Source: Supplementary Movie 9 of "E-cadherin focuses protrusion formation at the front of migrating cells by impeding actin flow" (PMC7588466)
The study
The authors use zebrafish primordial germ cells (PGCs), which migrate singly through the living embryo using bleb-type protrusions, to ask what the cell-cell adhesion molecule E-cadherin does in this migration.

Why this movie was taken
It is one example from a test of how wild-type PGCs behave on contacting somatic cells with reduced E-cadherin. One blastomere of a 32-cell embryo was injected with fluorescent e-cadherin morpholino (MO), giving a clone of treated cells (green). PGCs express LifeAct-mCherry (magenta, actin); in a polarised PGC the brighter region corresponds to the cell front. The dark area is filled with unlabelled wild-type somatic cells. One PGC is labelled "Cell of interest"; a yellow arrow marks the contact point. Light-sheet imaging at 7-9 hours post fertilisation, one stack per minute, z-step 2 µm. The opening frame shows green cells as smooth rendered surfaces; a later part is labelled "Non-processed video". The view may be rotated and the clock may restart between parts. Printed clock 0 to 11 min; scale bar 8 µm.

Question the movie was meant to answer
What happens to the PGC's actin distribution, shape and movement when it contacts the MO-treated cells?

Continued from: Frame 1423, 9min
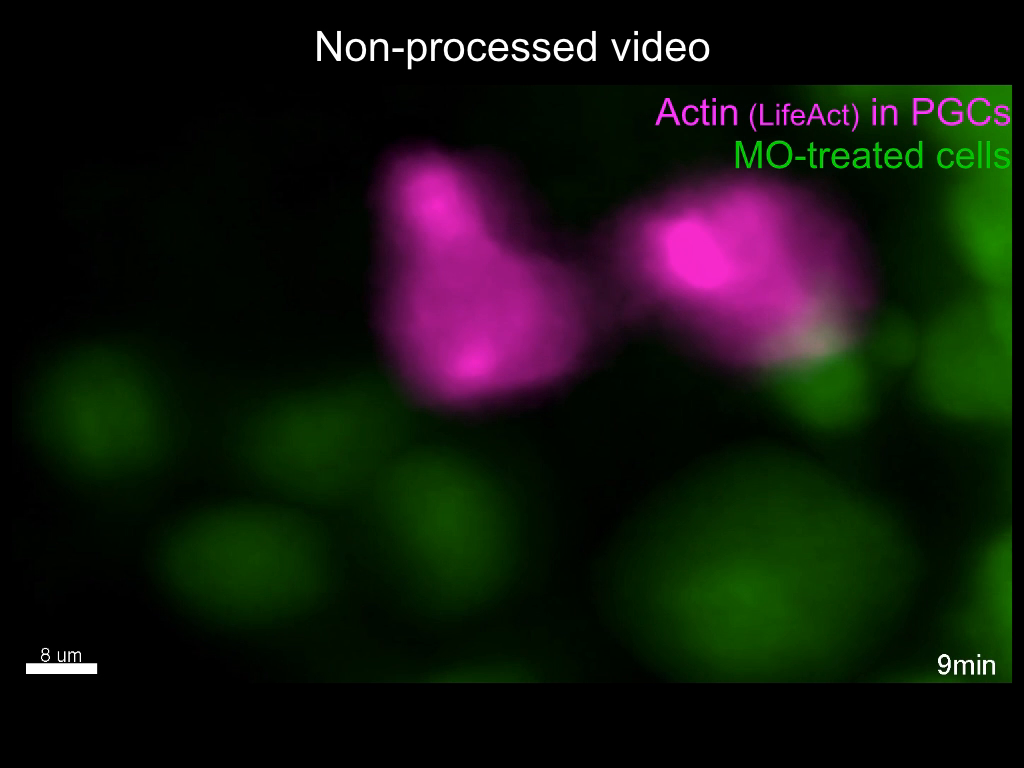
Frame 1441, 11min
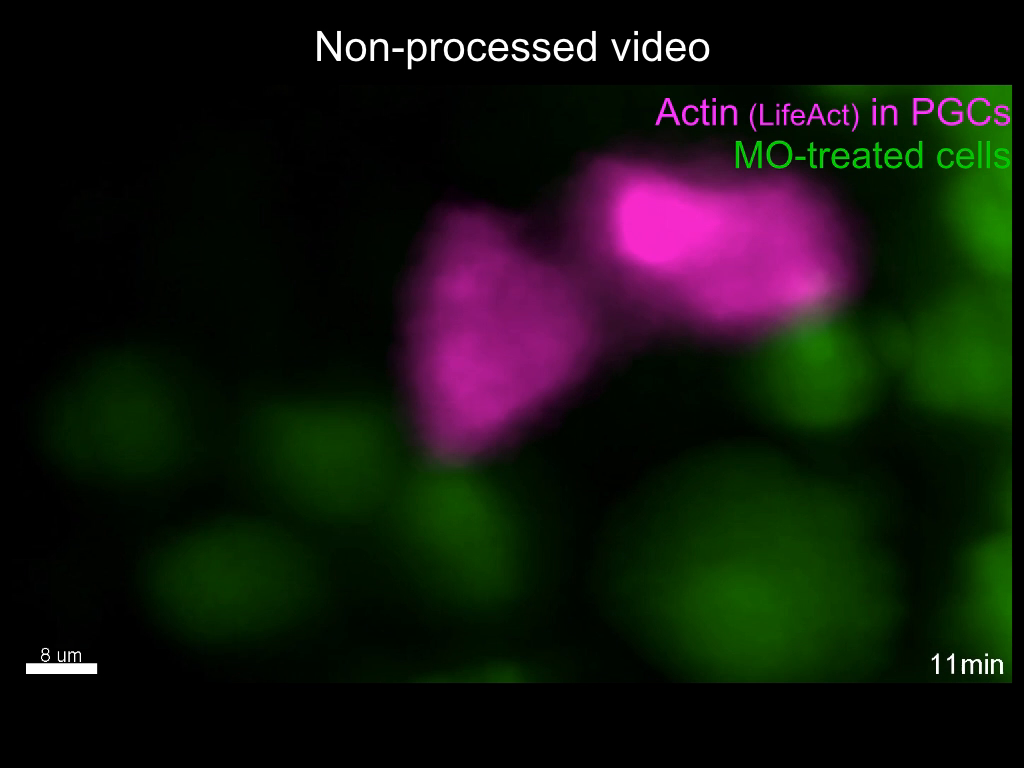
The tested PGC abandons its second front as well, ends with no detectable front and falls back toward treated cells, confirming the rendered sequence. In the first new stack both LifeAct patches disperse and the protrusion shortens by about 3 µm; in the next it withdraws about 4 µm more, while the opposite end tapers and advances to the edge of another treated cell. That cell moved little, so the PGC's own displacement closes the gap. The advancing end lacks an actin-rich cortex, so this may be bleb-driven tumbling or passive displacement rather than directed migration. The outcome is loss of polarity rather than a completed turn.

The companion behaves differently: its actin front enlarges and advances about 5 µm away from its treated neighbour, which it still touches. It may be finding traction on wild-type cells. Contact with treated cells therefore does not always abolish polarity, and one example cannot separate poor actin coupling from spontaneous tumbling.

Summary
Zebrafish PGCs move singly, building an actin-rich front from which blebs inflate. From other work, E-cadherin links rearward actin flow to neighbouring cells, and may act as friction that keeps the front focused (PMC9337749). Here one PGC, abutting a second, met somatic cells expected to have reduced E-cadherin. At 0 min its LifeAct was broadly spread. By 2 min it had gathered at a front facing treated cells, and at 3 min this front was a band about 11 µm long, with a treated neighbour, which had extended toward the PGC, touching its flank. By 4 min the band had gone, although that end stretched about 3 µm further, and at 6 min LifeAct was diffuse in an oval body. At 7 min a new patch formed about a quarter-turn from the contact. By 9 min a protrusion about 10 µm long, with actin at its tip, pointed into wild-type-filled tissue, while a weaker patch lay at the old end. By 10–11 min both patches had faded, the protrusion had shortened, and the opposite end had advanced to another treated cell. The companion also lost its front by 4 min, but rebuilt one on the side facing the tested PGC by 9 min and kept it. The clock changes shortly before each new stack appears; these times are those of the stacks.

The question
The movie answers the descriptive question. After the marked contact at 3 min, the tested PGC lost its actin front within about a minute, became oval, made one short-lived new front (7–9 min), and ended tapered, with weak, diffuse LifeAct at 11 min. It made no net escape: its body centre moved about 5 µm toward treated cells after 9 min. The movie's opening title calls this behaviour loss of polarity, and the actin supports that. The 3-, 4- and 11-min stacks show it best. The sequence fits destabilised polarity where E-cadherin coupling is weak, but cannot prove cause: PGCs alternate between polar and apolar phases anyway (PMC8260996), the front was already shifting before contact, E-cadherin was not measured, and no contact with control-treated cells is shown. Two companion movies of the same test show other outcomes: one PGC keeps its front while sliding along treated cells, and another builds a front away from them and leaves. Only counts over many contacts can show how strongly treated cells bias the response.

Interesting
First, both PGCs lost their fronts in the same minute, between 3 and 4 min, but only the companion rebuilt a lasting one, while still apparently touching its treated neighbour. Treated contacts could have destabilised both, or the two may share a rhythm, for instance as recent sister cells. I am confident of the timing to within a minute; the explanation is a guess. Imaging PGC pairs with and without treated neighbours would separate these.

Second, the tested PGC's ends advanced without visible actin enrichment, at 4 min past the first treated neighbour and at 10–11 min toward a second. This could be bleb expansion, where membrane initially lacks cortical actin, or passive displacement. I am moderately sure of the advances, not their mechanism. Membrane and myosin reporters imaged every few seconds, with somatic cell tracking, would separate these.

Third, the treated neighbour extended 2–3 µm toward the PGC before contact, and others changed shape. Low adhesion may make somatic cells more motile, or epiboly may move them. I am fairly sure of the deformation. Control-morpholino clones would be the comparison.

